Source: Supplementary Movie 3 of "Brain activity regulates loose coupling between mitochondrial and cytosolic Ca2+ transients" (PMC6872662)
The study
The authors use two-photon microscopy through a cranial window in awake, head-fixed mice to film calcium in the mitochondria and cytosol of cortical pyramidal neurons, at rest and during treadmill running or visual stimulation.

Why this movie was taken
It is a control. The study's mitochondrial calcium sensor, mito-GCaMP6f, is GFP-based and could also respond to pH. Here L2/3 pyramidal neurons of primary motor cortex instead express mito-pHtomato (red), a mitochondria-targeted pH sensor that lacks the calcium-sensing part. The field is about 30 µm below the pia, a depth where the paper images L1 dendrites. The mouse is filmed at rest and while running on a treadmill; the frames seen carry no label for the running period. Single red panel, scale bar 10 µm. No clock is printed. The methods give 2 frames per second for L1 and 300-frame trials with running in frames 101-200, but this file has 275 frames, so its exact timing is unsure.

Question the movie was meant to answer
Does the mito-pHtomato signal change over time, at rest or during running, and if so, where and how?

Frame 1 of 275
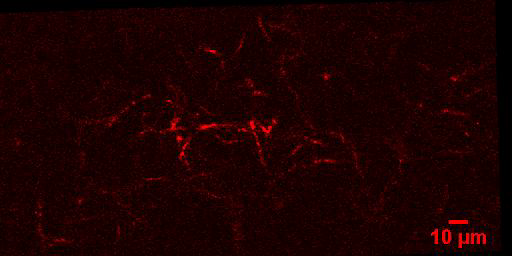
Apical tuft dendrites of layer 2/3 pyramidal neurons run through layer 1 of motor cortex here, and their mitochondria carry mito-pHtomato in the matrix. The mitochondria appear as thin rods and beaded strings that trace branching dendritic paths. This fits the long, end-to-end mitochondria known from pyramidal dendrites, while the dendritic cytosol and spines stay unlabelled. In such mitochondria, the respiratory chain pumps protons out, keeping the matrix alkaline and building the membrane potential that drives ATP synthesis and pulls in calcium through the uniporter. pHtomato brightens as pH rises and dims as it falls, but does not sense calcium. Running excites motor cortex, so the test is whether dendritic activity shifts matrix pH enough to mimic a calcium signal in GFP-based mito-GCaMP6f.

The mouse is probably at rest now, as trials begin before running. The brightest mitochondria line one branching stretch near the middle of the field, with fainter segments scattered around it, including a few short rods in the enlarged region. A single frame cannot tell whether these differences reflect pH: sensor expression, mitochondrial density and how much of each dendrite lies in the focal plane could all produce them. This frame is therefore the baseline, and a pH change would have to appear as brightening or dimming of the same mitochondria over time.

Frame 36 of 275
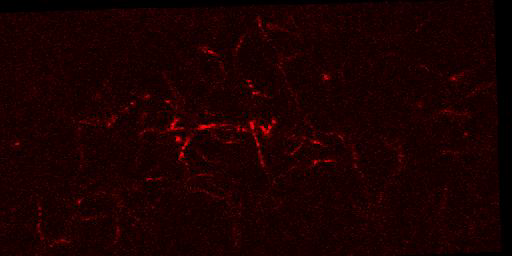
The dendritic mitochondria hold a steady matrix pH over this stretch, which is probably still rest. The mito-pHtomato signal along the brightest branching dendrite, and in the short rods beside it, stays about as bright as at the start. Fainter segments fade and return from frame to frame without a lasting trend or a wave along a dendrite, as expected from weak signal and slight focus shifts in an awake animal.

Steady pH need not mean idle mitochondria: proton pumping is probably balanced by return through ATP synthase, ion exchangers and leak. pHtomato's reported pKa, near 7.8, is close to typical matrix pH, so a sizeable shift should be detectable, though small or very brief ones could be missed.

The mitochondria also keep their places, with no clear transport, fusion or fission, in line with the low motility reported in mature dendrites. This gives a stable resting baseline, but does not yet test running.

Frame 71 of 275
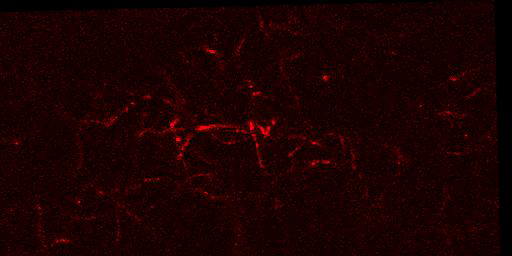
The dendritic mitochondria still hold their matrix pH steady, and the animal is probably still at rest. The mitochondria of the bright branching dendrite, its forked end and the separate short rods nearby keep about the same mito-pHtomato signal throughout. Only the dim segments flicker, without spread along a dendrite or a change shared across the field.

This stretch also lacks any clear spontaneous event in a single mitochondrion. In other preparations, including neurons, individual mitochondria sometimes show brief matrix alkalinisations ("pH flashes") lasting seconds to tens of seconds, linked to short drops in membrane potential. pHtomato should report one as a rod or short segment brightening and then recovering while its neighbours stay constant. No bright segment does so here, although a weak flash in a dim mitochondrion could be lost in noise.

The signal also shows no obvious progressive loss, so bleaching is unlikely to be hiding a slow alkalinisation. The response to running remains untested.

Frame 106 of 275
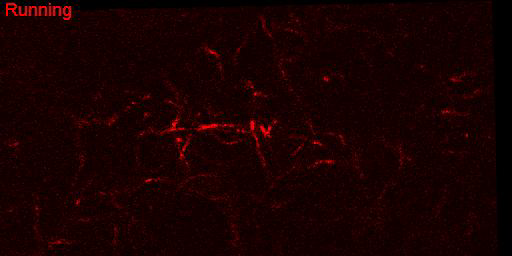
The mouse has now started running, and the dendritic mitochondria show no coordinated shift in matrix pH at the onset. The "Running" label first appears at frame 101, which supports the earlier guess that the previous frames were rest. The V-shaped group, the junction at the main branch's other end and the rod lying apart above keep roughly their resting mito-pHtomato signal, and the long mitochondrion is only slightly brighter.

The fainter mitochondria change more, and in opposite directions. A faint short rod beneath the junction is nearly half again as bright by the last two frames, while the thin process descending beside the V-shaped group has dimmed by about a tenth. Brain movement shifting the focus by a small amount is the likelier cause, although the tissue has so far moved less than a micrometre sideways; a local pH change in the short rod cannot yet be excluded.

Activity could push pH either way: calcium pumps that import protons can acidify the cytosol and, in turn, the matrix, whereas faster respiration can make the matrix more alkaline. Neither is evident as a shared change, but only six frames of running have been shown (about 3 seconds at 2 frames per second), so a slower response remains possible.

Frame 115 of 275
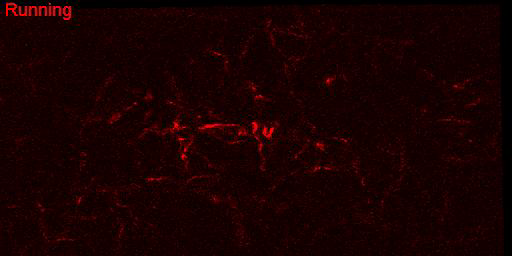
The dendritic mitochondria brighten and dim in brief, opposed jumps as the mouse runs, rather than showing a sustained matrix pH response. At frame 108 the long mitochondrion of the main branch is almost half again as bright as at rest and the junction at its end about a third brighter, while the rod lying apart above dims by about a quarter. All are back near resting level one frame later. The faint short rod below the junction flares at 108, 110 and 115, with weaker frames between, and the rod above dips to about half at 115 after a normal frame.

A pH flash could brighten one mitochondrion, but typically lasts seconds and would not dim a separate one in the same frame. Up-and-down movement of the brain explains this better: in other running mice it reaches several micrometres and makes sub-micrometre structures look brighter or dimmer [PMC7318612].

If running is driving calcium into these matrices, which this sensor cannot show, the pH effect must be small or balanced. Calcium entry through the uniporter partly depolarises the inner membrane and allows more proton pumping, which tends to alkalinise the matrix, while proton-coupled phosphate uptake and matrix buffering probably oppose this. About 7 seconds or more of running have passed at 2 frames per second, so slower changes remain possible.

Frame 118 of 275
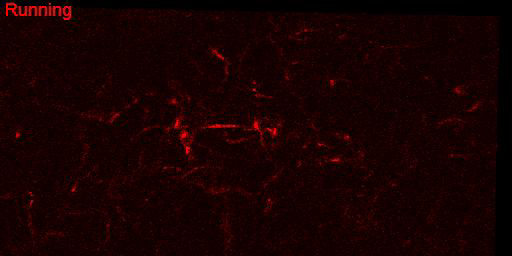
The dendritic mitochondria still show no lasting or coordinated matrix pH change, about 9 seconds or more into running at 2 frames per second. The junction and the separate rod above that had dimmed recover at once, which supports focal movement over acidification for both.

In the latest frame, several mitochondria of the main branch dim together: the long mitochondrion by about a quarter, the V-shaped group by nearly a third and the process descending beside it by about 40%. The cluster below the junction instead looks fuller, and a faint line of mitochondria has appeared below. Acidification could dim the first three, but would not brighten neighbours, reveal a new line or displace the tissue. The dendrites are displaced by a few micrometres here and the image is stretched unevenly, as happens when the brain moves during a scan; the apparent tilt of the whole field is mostly image alignment, because the frame's border tilts with it. Running probably moves the brain through body motion, and perhaps vessel dilation, carrying thin dendrites in and out of focus. A bright patch near the field's edge lasts only frame 117, too brief for a typical pH flash and more likely motion-related.

Whether the dimming persists will decide between movement and acidification.

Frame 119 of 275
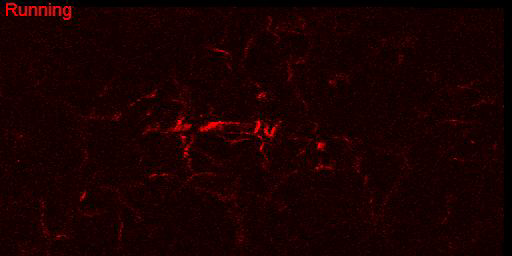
The brain is probably moving strongly under the running mouse here, and the dendritic mitochondria give no convincing sign of a matrix pH change. The dimming of the previous frame does not persist: between these two frames the long mitochondrion swings from a quarter below its resting mito-pHtomato signal to about half above it, becoming broader and slanted, and the V-shaped group and junction rise with it. The process descending beside the V-shaped group looks kinked, and a compact bright spot appears beyond that group.

At the same moment the separate rod above dims by about a third. This repeats the pairing at frame 108, when the long mitochondrion and junction brightened and that rod dimmed. The rod and the long mitochondrion therefore probably lie at different depths, so that one movement sharpens one and blurs the other.

A local alkalinisation could brighten part of a mitochondrion, but would not by itself change its outline, bend a neighbour or fit a repeating exchange with a separate dendrite. Real swelling or fission at several sites within one frame is also unlikely. A pH rise in the brightened stretch would have to outlast the movement to be believable.

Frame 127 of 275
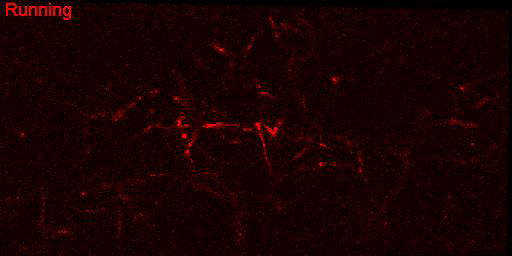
The dendritic mitochondria show no lasting matrix pH rise: the broad, bright stretch at frame 119 is thin again in the very next frame, so it failed the test of outlasting the movement. A smaller version returns at frame 123, with the long mitochondrion about a third brighter and the faint short rod below the junction also up, while the separate rod above again drops by about a third; one frame later this too has gone. A pH flash typically lasts seconds and would not need to be paired with dimming elsewhere, so the repeating exchange fits dendrites at different depths moving through focus. The compact bright spot beyond the V-shaped group disappears just as fast.

The process descending beside the V-shaped group becomes a straighter, more continuous line, while the faint line below the branch weakens. The tissue then steadies, and the long mitochondrion, junction and V-shaped group settle near their resting signal.

About 13 seconds or more into running, at 2 frames per second, proton pumping and return still appear balanced, though small shifts could be hidden by motion.

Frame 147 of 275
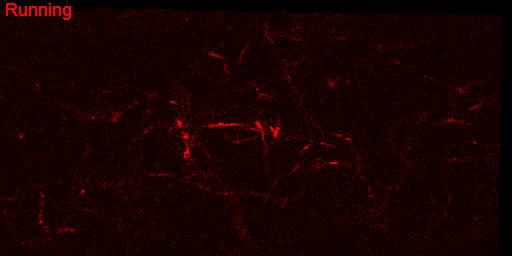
The dendritic mitochondria keep a nearly steady matrix pH well into running, about 23 seconds or more at 2 frames per second. Through most of this interval the tissue is fairly still. The long mitochondrion of the main branch and the V-shaped group at its end average within a few percent of their resting mito-pHtomato signal, with no build-up or wave. The process descending beside the V-shaped group is steady too, but about 15% dimmer than at rest, a level it has kept since running began. A mild local acidification could do this, yet its bright neighbours do not share it and a thin process loses signal easily when focus shifts, so movement is the likelier cause.

This is a good test of a slow response. Matrix calcium rises often last seconds or longer in other work, so a large accompanying pH change should have had time to appear.

Only near the end does the tissue shift. At the latest frame the descending process falls to about half, the long mitochondrion also dims, and a line of mitochondria appears below. The same fading process and emerging line accompanied the movement at frame 118, so these dendrites probably lie at different depths and swap focus as the brain moves. Local pH changes would be unlikely to repeat that pattern, though small ones remain possible.

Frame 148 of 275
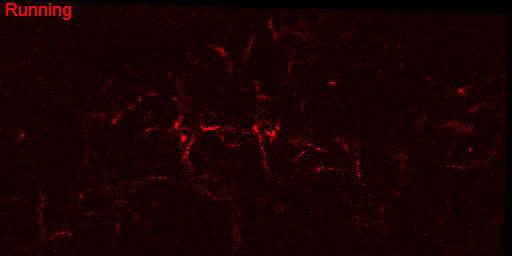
The dendritic mitochondria still give no sign of a running-evoked matrix pH change. The brain is probably moving back toward its earlier position under the running mouse. From one displayed frame to the next, the process descending beside the V-shaped group regains most of the mito-pHtomato signal it had lost, the line of mitochondria below it mostly disappears, and the sharp rod to its side dims. This reverses the exchange seen at frame 147, strengthening the idea that these dendrites lie at different depths.

The return is not a perfect reset: the main branch's long mitochondrion looks shorter and stays about a fifth below its resting signal, the V-shaped group is more spread out, and a beaded string and a vertical process appear elsewhere. Acidification could dim part of the long mitochondrion, but simultaneous gains and losses in unrelated dendrites fit uneven tissue movement better. Real fission or transport at so many sites between two frames is unlikely, even if some running frames were left out here. Small pH shifts remain hidden by this motion.

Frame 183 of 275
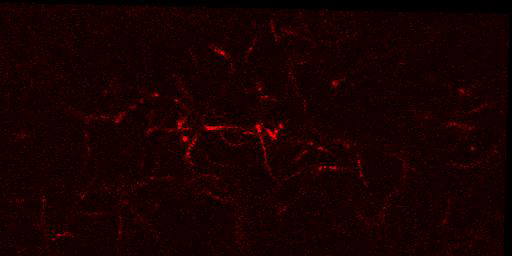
The mouse has now stopped running, and the bright dendritic mitochondria carry a nearly steady matrix pH through the end of the run and into early rest. The "Running" label is last present at frame 175. Movement still makes segments jump until about frame 160: the long mitochondrion recovers to above its resting signal at 149, then alternates between brighter and dimmer frames, and the rod above rounds up and brightens for frame 154 alone. The tissue then quiets before the label goes. In those still running frames the V-shaped group and the long mitochondrion are within about 4% of rest.

Across the stop the V-shaped group does not change visibly and the long mitochondrion dims only slightly. The descending process stays about 15% dimmer than before running, as does the junction, while the rod above returns toward its resting level. These mixed offsets suggest a slightly different focal plane more than a shared acidification, although a mild local one is possible. Neither a large shift nor a rebound appears at the stop, so proton pumping and return probably stayed balanced as demand changed, but only about 4 seconds of rest have passed at 2 frames per second.

Only 75 of the 100 running frames described in the methods are shown, while 100 frames of rest come before. Running frames were probably removed, perhaps for motion, so the true run may have been longer than the frames suggest.

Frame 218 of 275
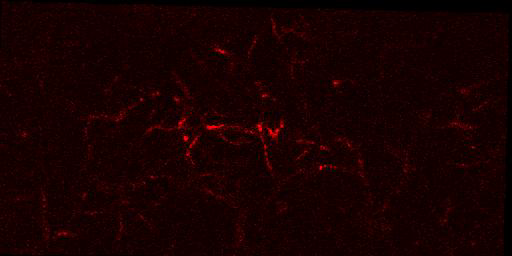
The dendritic mitochondria hold an almost steady matrix pH as the animal rests, now about 21 seconds after the stop at 2 frames per second, with only slow local drifts. The V-shaped group stays within a few percent of its level before running. The long mitochondrion slips gradually to about 10% below its pre-run mito-pHtomato signal and the junction to about 20% below, while the process descending beside the V-shaped group slowly recovers part of what it lost in the run.

After activity, mitochondria are known to release calcium in exchange for sodium and then expel the sodium in exchange for protons, which could acidify the matrix late. The decline of the long mitochondrion and junction has the right direction for that. Its absence from the V-shaped group, and the opposite trend in the descending process, make a slow change of focus or some local bleaching at least as likely, so any shared acidification is too small to detect or is offset by proton pumping and buffering.

The mitochondria also stay in place with much less distortion than during running, when the long mitochondrion's frame-to-frame fluctuation was more than twice as large. This supports body-driven brain movement as the cause of the earlier focal exchanges. No bright mitochondrion shows a clear pH flash, though a short one could be missed.

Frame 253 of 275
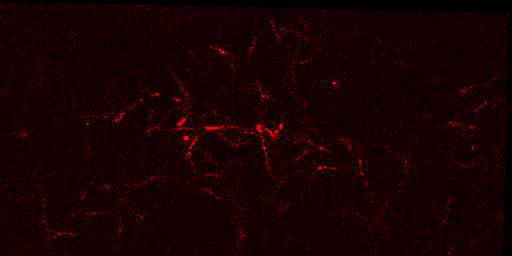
The dendritic mitochondria show no abrupt or shared change in matrix pH as rest continues, now about 39 seconds after the stop at 2 frames per second. The V-shaped group holds its mito-pHtomato signal and position. The slow drifts now diverge: the long mitochondrion slides to about 15% below its pre-run level, whereas the junction turns upward and the descending process climbs almost back to where it began. No mitochondrion brightens and recovers like a pH flash. A late acidification from calcium and sodium clearance shared across these dendrites is therefore less likely; a small one in the long mitochondrion alone cannot be separated from focus or bleaching.

For the control, large, sustained mito-GCaMP6f rises during running would be hard to blame on pH alone if these dendrites are typical. The movie cannot show whether they were active or took up calcium, however, and it includes no imposed pH change to prove the sensor's sensitivity here. Small shifts masked by motion during running also remain possible.

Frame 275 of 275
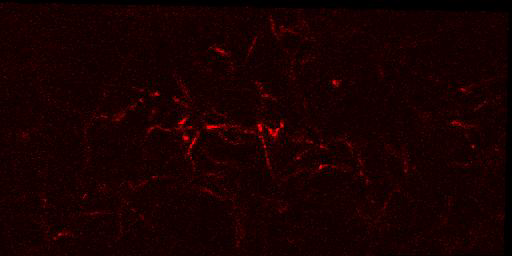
The dendritic mitochondria end the recording with no shared change in matrix pH, 50 seconds after running stopped at 2 frames per second. The V-shaped group closes within about 1% of its pre-run mito-pHtomato signal, and the descending process and the rod above within about 5%. The long mitochondrion remains about 15% dimmer and the junction about 10% dimmer. A modest local acidification could leave such a deficit, but so could bleaching or a slightly different focal plane, which the unequal changes favour. Fainter segments sharpen and fade, and no bright mitochondrion shows a clear pH flash.

The same mitochondria have stayed brightest through rest, running and recovery, apart from brief motion-related changes. This helps with the question left open at frame 1: their differences probably reflect mostly sensor amount, mitochondrial density and focus, although stable pH differences remain possible. Their stable layout also gives no clear sign of lasting fission, fusion or transport.

The control's answer is therefore no large or coordinated pH response to running here. In the study's calcium-sensor movie of running, one cell body's mitochondrial signal rises between two- and threefold and stays high; nothing in these dendrites resembles that. Proton pumping and return probably stayed balanced, helped by matrix buffering, but small or local shifts remain possible.

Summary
Dendritic mitochondria pump protons out of the matrix, keeping it alkaline and building the potential that drives ATP synthesis and calcium uptake. Mito-pHtomato reports matrix pH in apical tuft dendrites of layer 2/3 neurons. At rest (frames 1–100, about 50 s at 2 frames per second), the bright mitochondria of the main branching dendrite held a steady signal. Running is labelled in frames 101–175. During it, segments brightened and dimmed for single frames, in opposite directions: at 108, 119 and 123 the long mitochondrion brightened by about 30–50% while a separate rod dimmed by about 30%. At 118 and 147 the dendrites were also displaced and distorted. Brain movement through the focal plane probably caused these exchanges. During 50 s of recovery (frames 176–275) the V-shaped group kept its signal, the descending process regained most of a 15–20% dimming that began with running, and the long mitochondrion drifted to about 15% below its resting level. Proton pumping and return were therefore probably balanced throughout, with small local shifts unresolved. Only 75 of an expected 100 running frames are present, so times within the run are uncertain.

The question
The mito-pHtomato signal shows no large or coordinated change, at rest or during running. At rest, the bright mitochondria average within a few percent of a constant level in frames 1–100, and a change of about 10% lasting several seconds would have stood out in them. During running, the fairly still stretches at 128–144 and 165–175 show the long mitochondrion and V-shaped group within about 4% of rest, with no rise, dip or wave along a dendrite. Brief changes, as at 108, 119, 123 and 147, paired brightening with dimming or came with tissue displacement, and did not persist. Some lasting local decreases did occur: the descending process during running, and the long mitochondrion and junction afterward. They are not shared by neighbours and fit focus or bleaching at least as well as mild acidification. By contrast, in the study's calcium-sensor movie of cell bodies, the brightest cell's mitochondrial signal rises two- to threefold during running and stays high. The movie answers the question clearly for large, lasting changes but only partly overall: small or movement-masked shifts and changes in dim mitochondria could be missed, and a few of the brightest pixels are at the display maximum, so a rise there would look somewhat smaller. It also cannot show whether these dendrites were active, or how sensitive the sensor is here.

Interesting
First, the bright mitochondria keep their places and arrangement from frame 1 to 275, apart from tissue movement and image alignment. They may be anchored to supply fixed dendritic segments; in mature retinal ganglion cell dendrites, mitochondria also all but stop moving [PMC4749546]. I am fairly confident for these minutes only; imaging over hours with a structural marker, with and without disrupting the cytoskeleton, would test anchoring.

Second, a long mitochondrion occupies the main branch, while compact ones cluster at its ends, where other processes meet it. Mitochondria are enriched at branch points in retinal ganglion cell dendrites [PMC4749546], so this could mean local fission or greater energy demand at branch points, but overlapping dendrites or several mitochondria lying end to end could look the same. My confidence is low; a cytosolic fill, z-stacks and electron microscopy of the same dendrites would decide.

Third, no bright mitochondrion shows a clear pH flash lasting several seconds. Flashes of about 0.4 pH units, as reported in other cells [PMC3981180], should brighten pHtomato by tens of percent if the matrix is near its pKa, which would have been visible at rest. Flashes may be rare in healthy awake dendrites, or too small or brief to see. My confidence is moderate at rest and low during running; faster, motion-corrected imaging with a pH-insensitive matrix reference, plus an imposed alkalinisation, would set the detection limit.

